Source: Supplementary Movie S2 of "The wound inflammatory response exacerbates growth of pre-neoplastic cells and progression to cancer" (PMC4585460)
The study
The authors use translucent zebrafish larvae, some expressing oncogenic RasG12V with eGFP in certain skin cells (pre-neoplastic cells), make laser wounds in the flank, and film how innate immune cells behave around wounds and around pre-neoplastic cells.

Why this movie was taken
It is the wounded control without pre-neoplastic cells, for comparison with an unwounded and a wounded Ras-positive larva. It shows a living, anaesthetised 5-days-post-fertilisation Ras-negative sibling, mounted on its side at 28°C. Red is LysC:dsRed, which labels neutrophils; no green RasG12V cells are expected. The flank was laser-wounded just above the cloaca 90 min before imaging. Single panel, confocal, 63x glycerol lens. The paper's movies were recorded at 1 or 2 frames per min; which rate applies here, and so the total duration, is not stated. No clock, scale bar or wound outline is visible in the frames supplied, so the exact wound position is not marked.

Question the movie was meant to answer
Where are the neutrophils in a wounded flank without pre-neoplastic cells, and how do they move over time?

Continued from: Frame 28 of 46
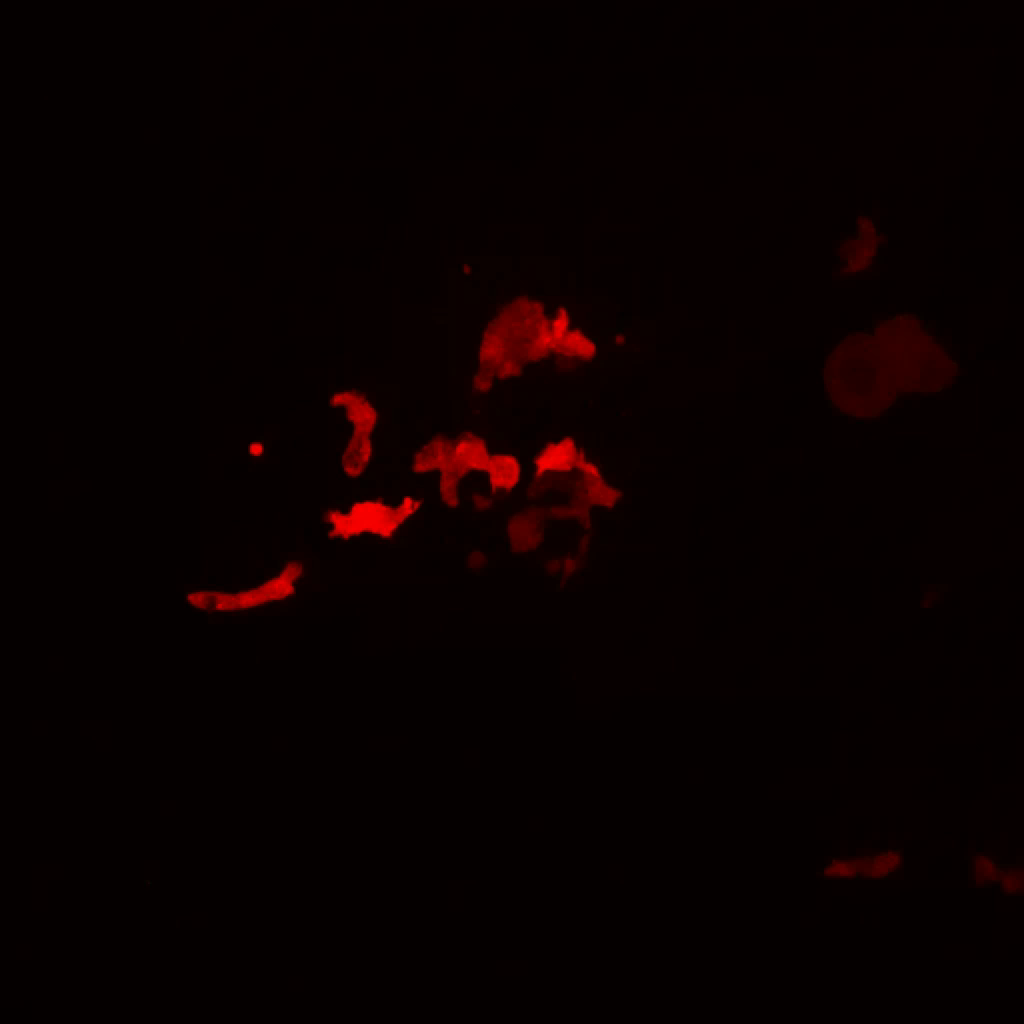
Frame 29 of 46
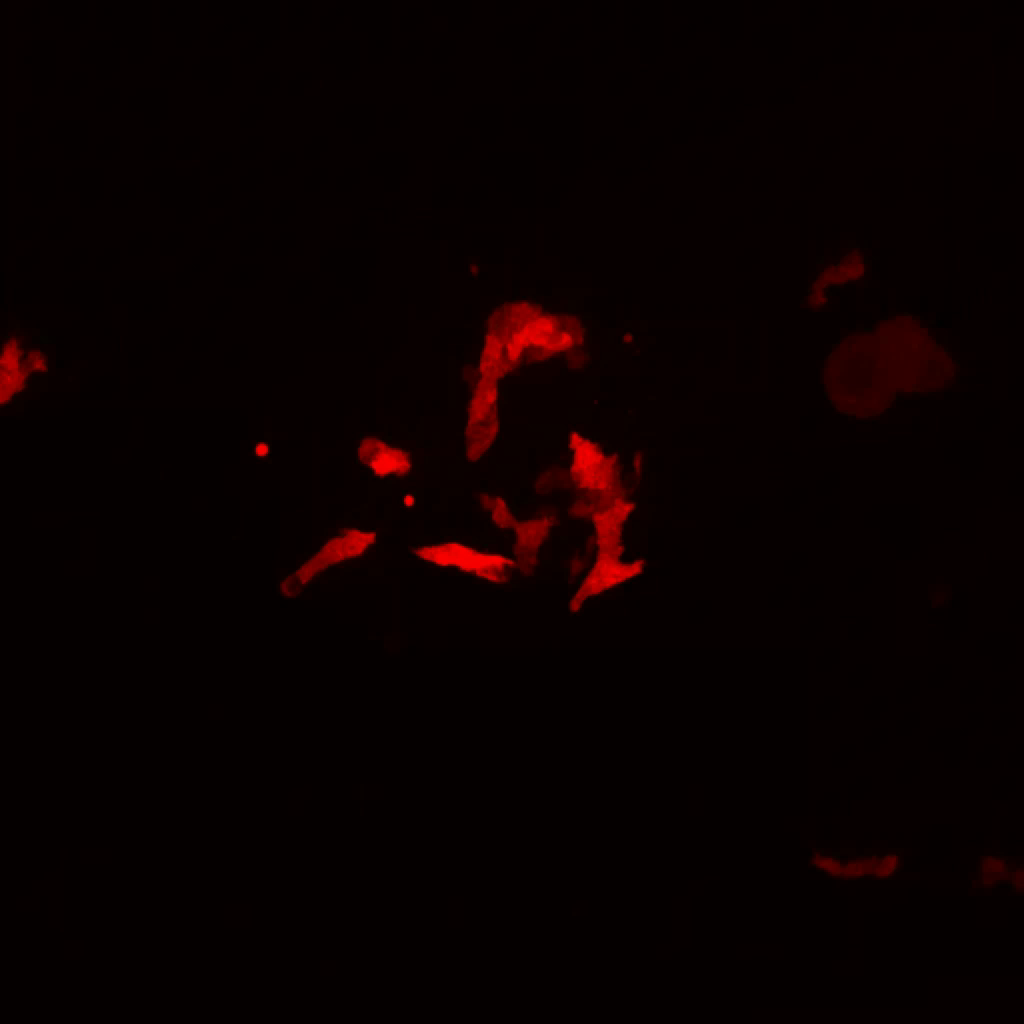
Inward traffic from the near side is now clear. The long neutrophil advances about a body length toward the group, and the dark, ring-like spot in its trailing end makes it recognisable in both frames. That settles last frame's doubt: this cell is crawling inward, front leading, though whether it is the earlier leaver returning remains unproven. The spot may be a vacuole or a fold in its tail. The bright, ragged neutrophil ahead probably becomes the spindle now reaching the lower patch, exposing a small round body again not engulfed. The S-shaped cell shortens and shifts inward too. The small bodies drift far less, so this is crawling.

Inside, the middle row dissolves. Some members probably joined the strand now hanging from the upper clump, others the branched far-side chain, while the dim mass becomes a forked cell. Attraction or contact evidently still gathers neutrophils as arrangements break. Another neutrophil appears at the near-side field edge, direction unknown, and the cell beyond the spheres stretches and shifts patchward.

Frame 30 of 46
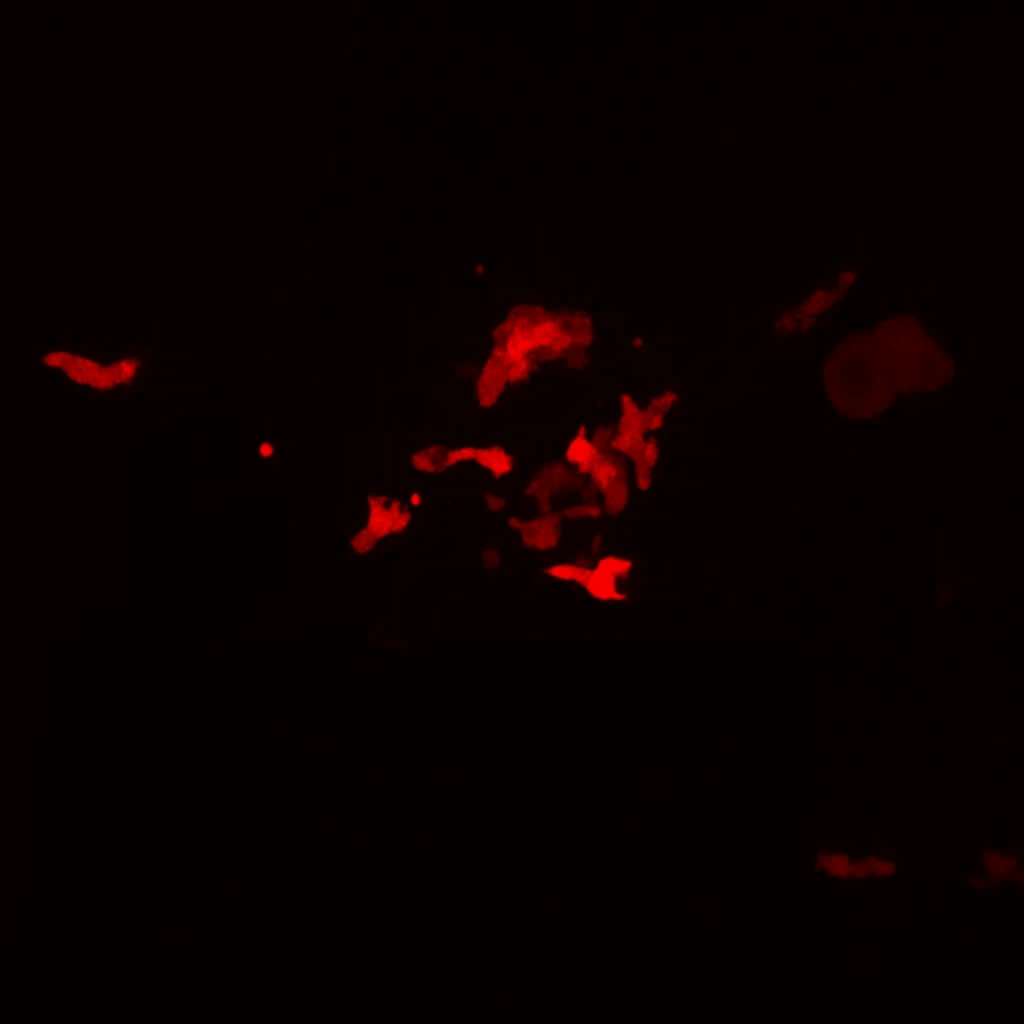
Near-side neutrophils keep crawling inward, now with several clear leading ends. The cell at the field edge comes fully into view about a body length closer, so last frame's unknown direction was inward; it could be an earlier leaver returning or a newcomer. The shortened neutrophil ahead stretches toward the middle, its bright front leading and its dim, bulbous rear trailing. The long inward crawler draws in its rear about twice as far as it advances its front, becoming short with a ragged, many-fingered edge, as if actomyosin contraction outpaced forward extension. Its fingers come close to a small round body without engulfing it.

The bright spindle probably crosses the lower patch, more than a body length, behind a forked front. The far-side chain separates and one branched member reaches outward, while the strand below the upper clump shortens back into it. Dim inner cells again surround an unlabelled gap, leaving faint pieces that may be fragments or out-of-focus tips. Beyond the spheres, the roamer continues patchward; the distant lower cells barely move, so motility differs between neutrophils.

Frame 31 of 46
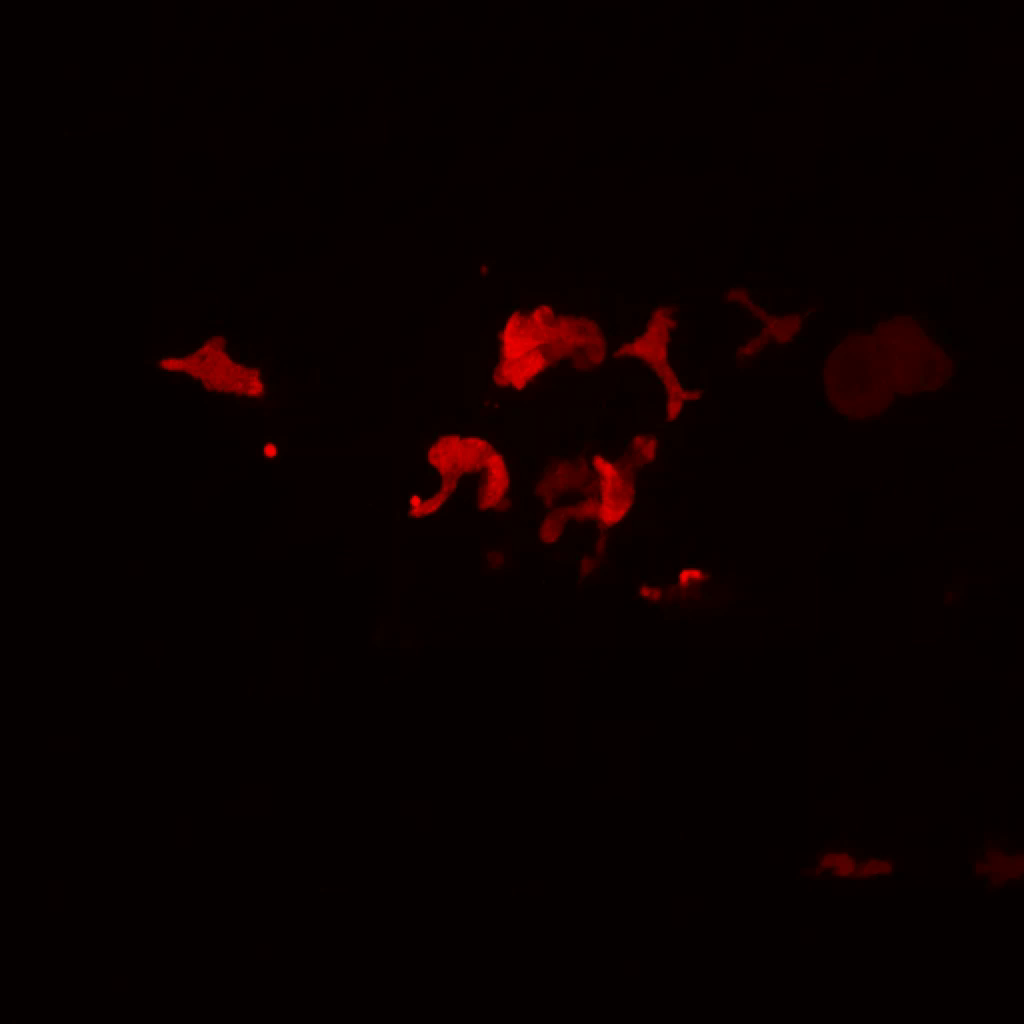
Near-side neutrophils keep arriving, and one now sprints. The cell that came in from the field edge crawls more than a body length toward the patch, broadening as it goes. Ahead of it, the ragged neutrophil has probably passed the small round body and caught up with its stretched neighbour, since an arch of probably two touching cells now stands there, its thin tail still against that body. This is contact, with no engulfment.

At the lower edge the bright, forked neutrophil keeps its direction out of the patch but shrinks to two bright spots in faint haze, probably diving deeper. The earlier spindle faded near here too, hinting at a shared route, perhaps a gap between tissue layers.

The outer branched cell leaves the far-side group for the upper clump's side, covering another small body, while the roamer beyond approaches with two arms spread patchward. The upper clump draws in its strand and rounds up, so some neutrophils stay gathered as others travel.

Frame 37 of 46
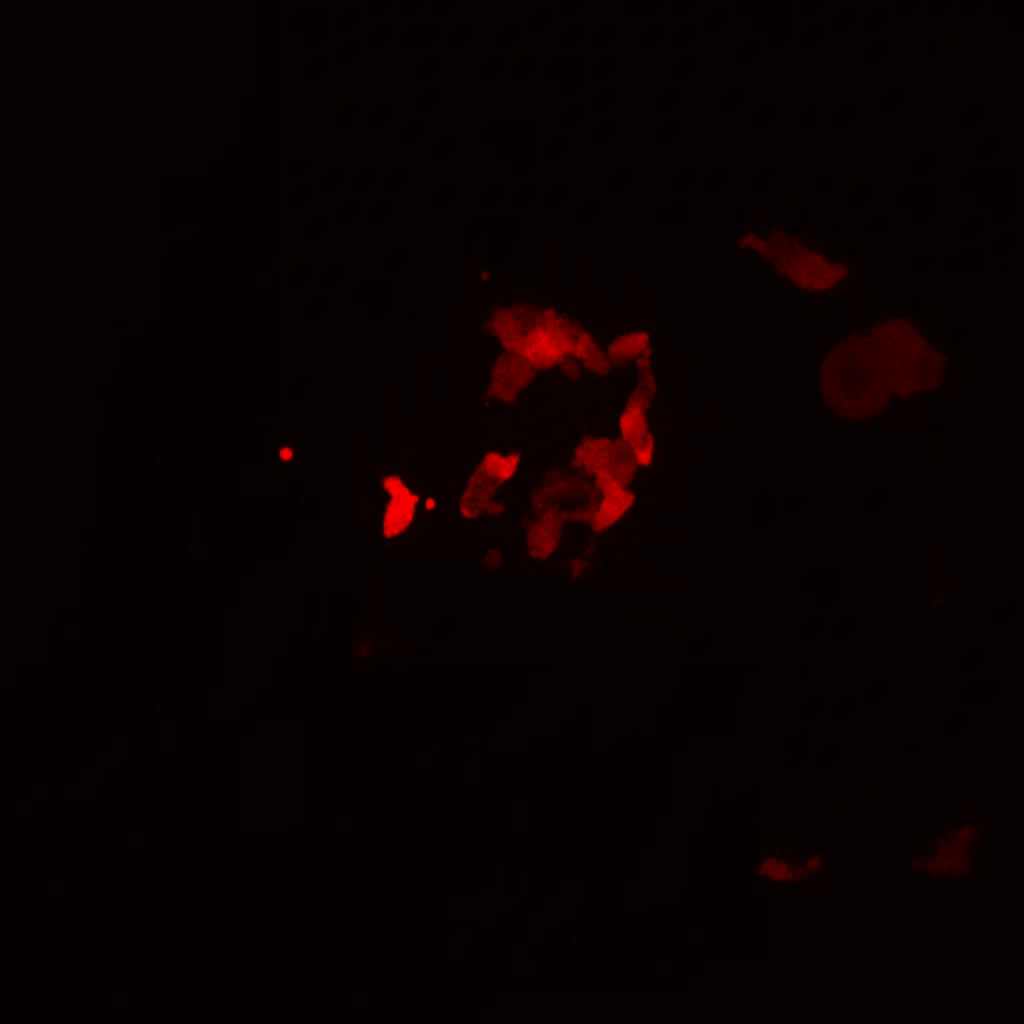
The neutrophils swing back from dispersal to holding together, and some contacts persist for a few frames. The near-side sprinter crawls in over three intervals, then stops beside the small round body, where it folds, forks and compacts without engulfing it. The arch ahead did contain two cells: they stretch apart, one hanging onto the upper clump and probably merging into it, the other staying alone just inside.

On the far side, a neutrophil comes in from outside and helps link the upper clump to the lower group. It is probably one of the two roamers, which could not be told apart after they met. That chain reshapes but holds over three frames, leaving a broken ring around an unlabelled space, while another cell keeps wandering outside. Lingering attractants or cell-to-cell signals could sustain this.

The lower-edge diver leaves only a very faint haze farther along its outward path, and one frame later a thin, bright streak flashes beyond that, next to a faint spot already lingering there. The diver has probably crawled on through deeper tissue and briefly resurfaced, although a different cell, or one carried in a vessel, could look the same. The two distant lower neutrophils only creep.

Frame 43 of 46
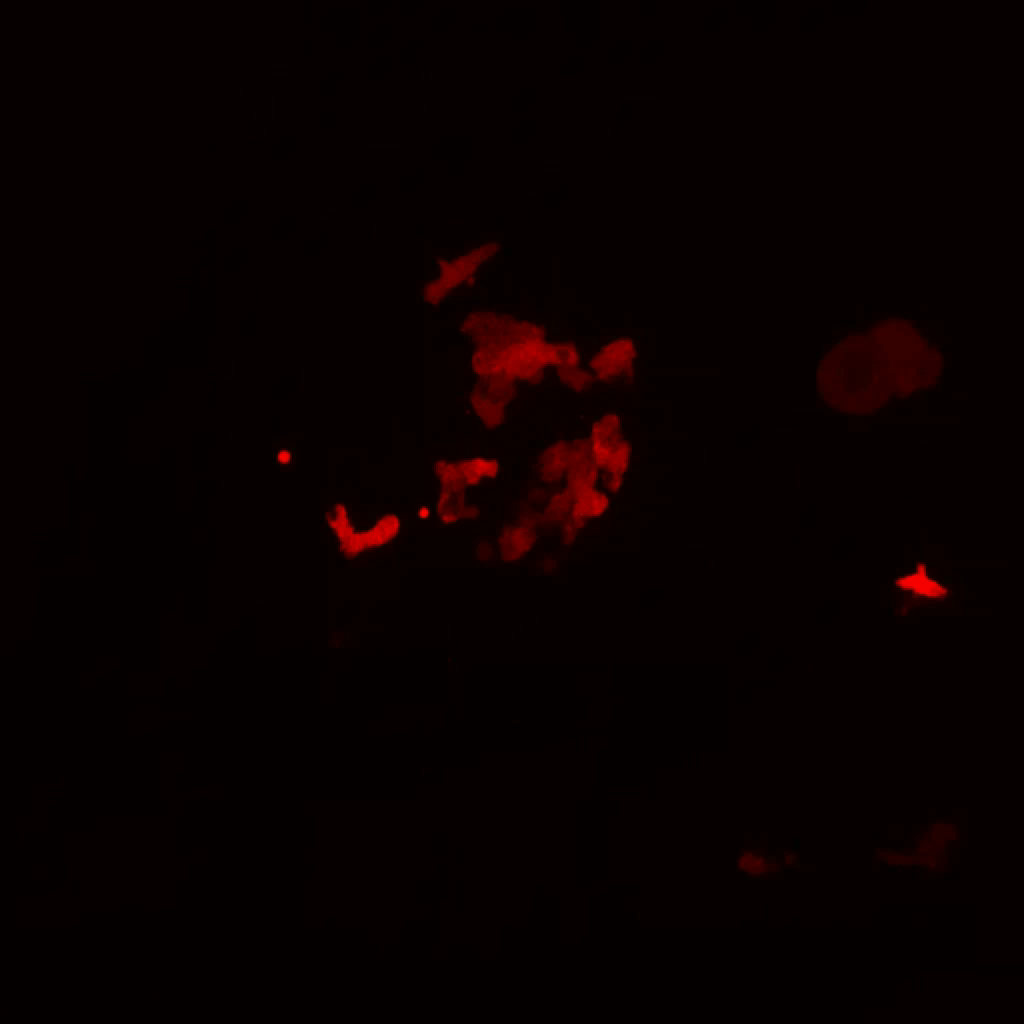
Most wound-side neutrophils have switched from travelling to staying put while they remodel their edges. The upper clump and lower group nearly keep their places over six intervals, and the lone inner cell forks repeatedly without crawling away. The near-side sprinter folds into a U and extends a split front outward, but barely leaves the small round body and does not engulf it. The far-side link broke immediately, so cells stay near each other without that bridge. Balanced or fading cues, or local adhesion, could explain this.

The machinery for fast crawling still works elsewhere. The outside roamer sweeps in a wide arc around the upper clump, shrinks and dims on the way as though passing through deeper or tighter tissue, then reappears as a slender cell that slows beside the clump. It is probably one cell throughout, so it curves inward rather than leaving.

Across the flank, a faint spot lingers for several frames before a bright, spiky neutrophil appears beside it, close to where the one-frame streak flashed earlier; a cell there is probably rising from deeper tissue or a vessel. The two distant lower cells shift much like the patch, so their creep may be tissue movement.

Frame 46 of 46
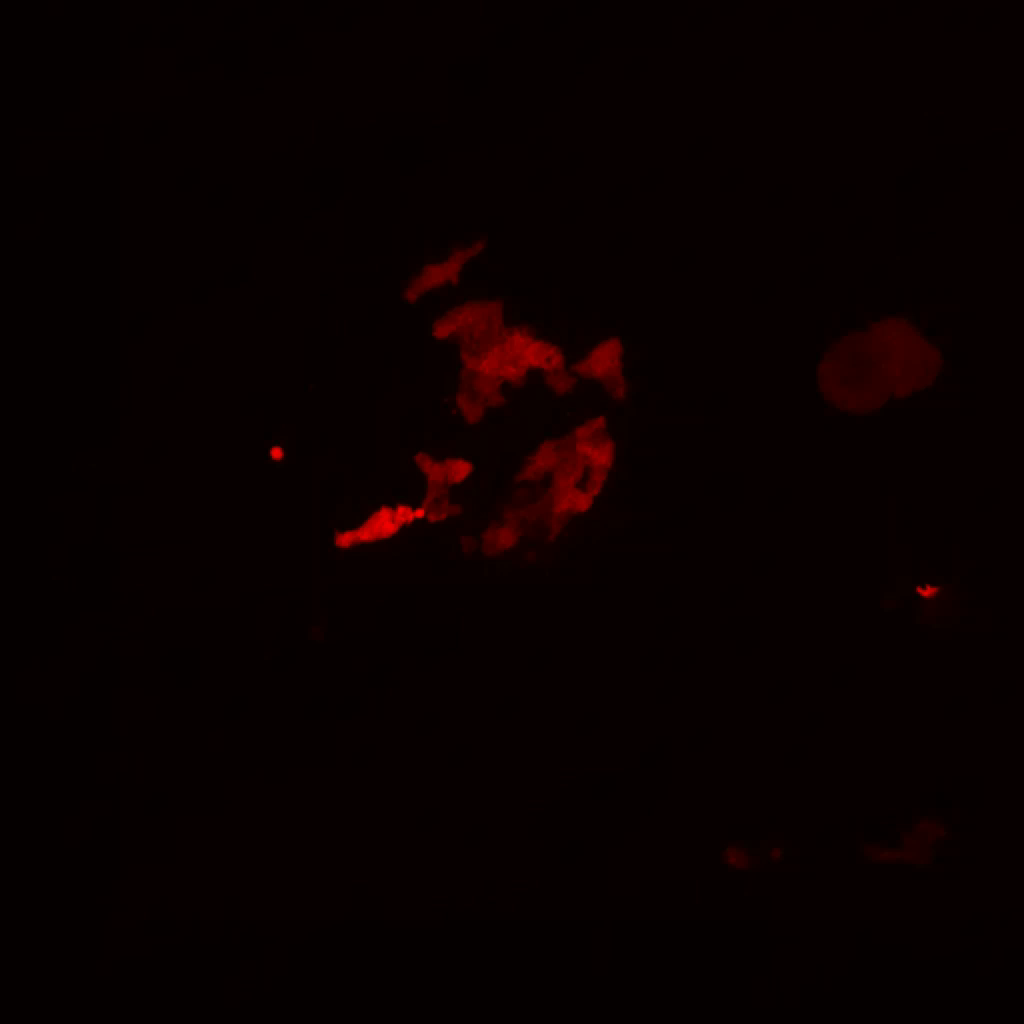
Most wound-side neutrophils end the movie held in place. The upper clump, lower group, lone inner cell and slender outside cell shift together, by about as much as the distant lower cells, so the tissue is probably carrying them while they remodel their edges.

The near-side neutrophil repolarises: its outward split front shrinks, its inward arm lengthens, and it straightens into a spindle whose knobbly leading end meets the small round body. Recruitment or retention cues therefore probably still act. The body remains visible, without clear engulfment. The small bodies shift less than the patch and the spheres hardly at all, so I was wrong to treat the small bodies as a reliable drift reference; they may lie at another depth, making some "contacts" mere overlap.

Across the flank, the spiky neutrophil shrinks, vanishes and partly reappears in place, probably probing between depths rather than simply emerging. Without RasG12V cells, neutrophils still gather and exchange around a local focus, without complete dispersal here.

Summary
Neutrophils, filled by LysC:dsRed, gather at one patch of the wounded flank and crawl by repeatedly remaking their shape. In other zebrafish wounds, damage signals and neutrophil-derived attractants guide them; neither is labelled here. The 46 frames span about 23–45 minutes, depending on the frame rate, starting 90 minutes after wounding.

The patch already existed at frame 2. Until about frame 14, neutrophils regrouped through its middle while some outlying cells probably joined and others probably passed by. From frames 15 to 28 contacts broke and some cells crawled out, most clearly at frames 23–26. Near-side cells then crawled inward at frames 28–34. Cells slowed gradually after about frame 32: until then only about a quarter to a half of the labelled area overlapped from one frame to the next, rising to about 70% by frames 40–46, when most patch neutrophils only changed shape at their edges. Gathering and leaving overlapped during the mobile phase, perhaps because attraction, local contact and outward crawling compete.

Slow tissue drift adds to cell movement, but the fast crawlers outpaced it. The two large spheres never crawled. Their roundness, size and pairing resemble the mucus-secreting skin cells in the Ras-positive movies, so they may be such cells with non-neutrophil fluorescence, though nothing here identifies them.

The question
The movie answers partly. Most visible neutrophils stay at one local patch, with a few scattered across the flank (frames 2, 14, 24, 46). Individual cells crawl into, through and out of it: frame 14 shows them bridging its middle, frames 23–26 show exit, and frames 28–34 show inward crawling. The patch loosens but never empties, and late movement is mainly local (frames 37–46). This agrees with earlier work on flank laser wounds without transformed cells, where about a dozen LysC-labelled cells arrived within 30 minutes, stayed about an hour each at early times, and later left (PMC3001901).

The unwounded Ras-positive movie shows only a few neutrophils, whereas the wounded Ras-positive one shows them spread more widely, with some on RasG12V cells. That contrast rests on one larva per condition. The wound is not outlined here, so the patch being the wound site is likely, not shown. Frame spacing and overlap prevent continuous tracking of most cells, and the unstated rate and scale prevent speeds.

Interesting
First, neutrophils seem to leave and come back at the same border (frames 23–31). This fits reversible exploration better than committed departure: at other zebrafish wounds, outward movement resembles undirected spreading (PMC3413999), and the receptor Cxcr1 promotes clustering while Cxcr2 promotes two-way motion (PMC6856356). Inward and outward crawling is fairly certain; return of the same cell is not. Photoconverting patch neutrophils and tracking them faster would test it.

Second, neutrophils form chains and arches that break within a few frames, yet the patch persists, and most cells later slow (frames 13–15, 26–27, 37–46). Shared attractants may retain them better than lasting adhesion, although stress from imaging or anaesthesia could also slow cells. This is a moderate-confidence reading; blocking LTB4 signalling while imaging wound cues and contacts in 3D would help.

Third, neutrophils repeatedly meet small round bodies without clear uptake, and the isolated one persists throughout. It could be cell debris they ignore, such as the neutrophil fragments seen around swarms at other zebrafish wounds (PMC8298094), or lie at another depth. Persistence is clear; identity and contact are uncertain. 3D imaging with a death marker, neutrophil membrane label and macrophage reporter would distinguish these.

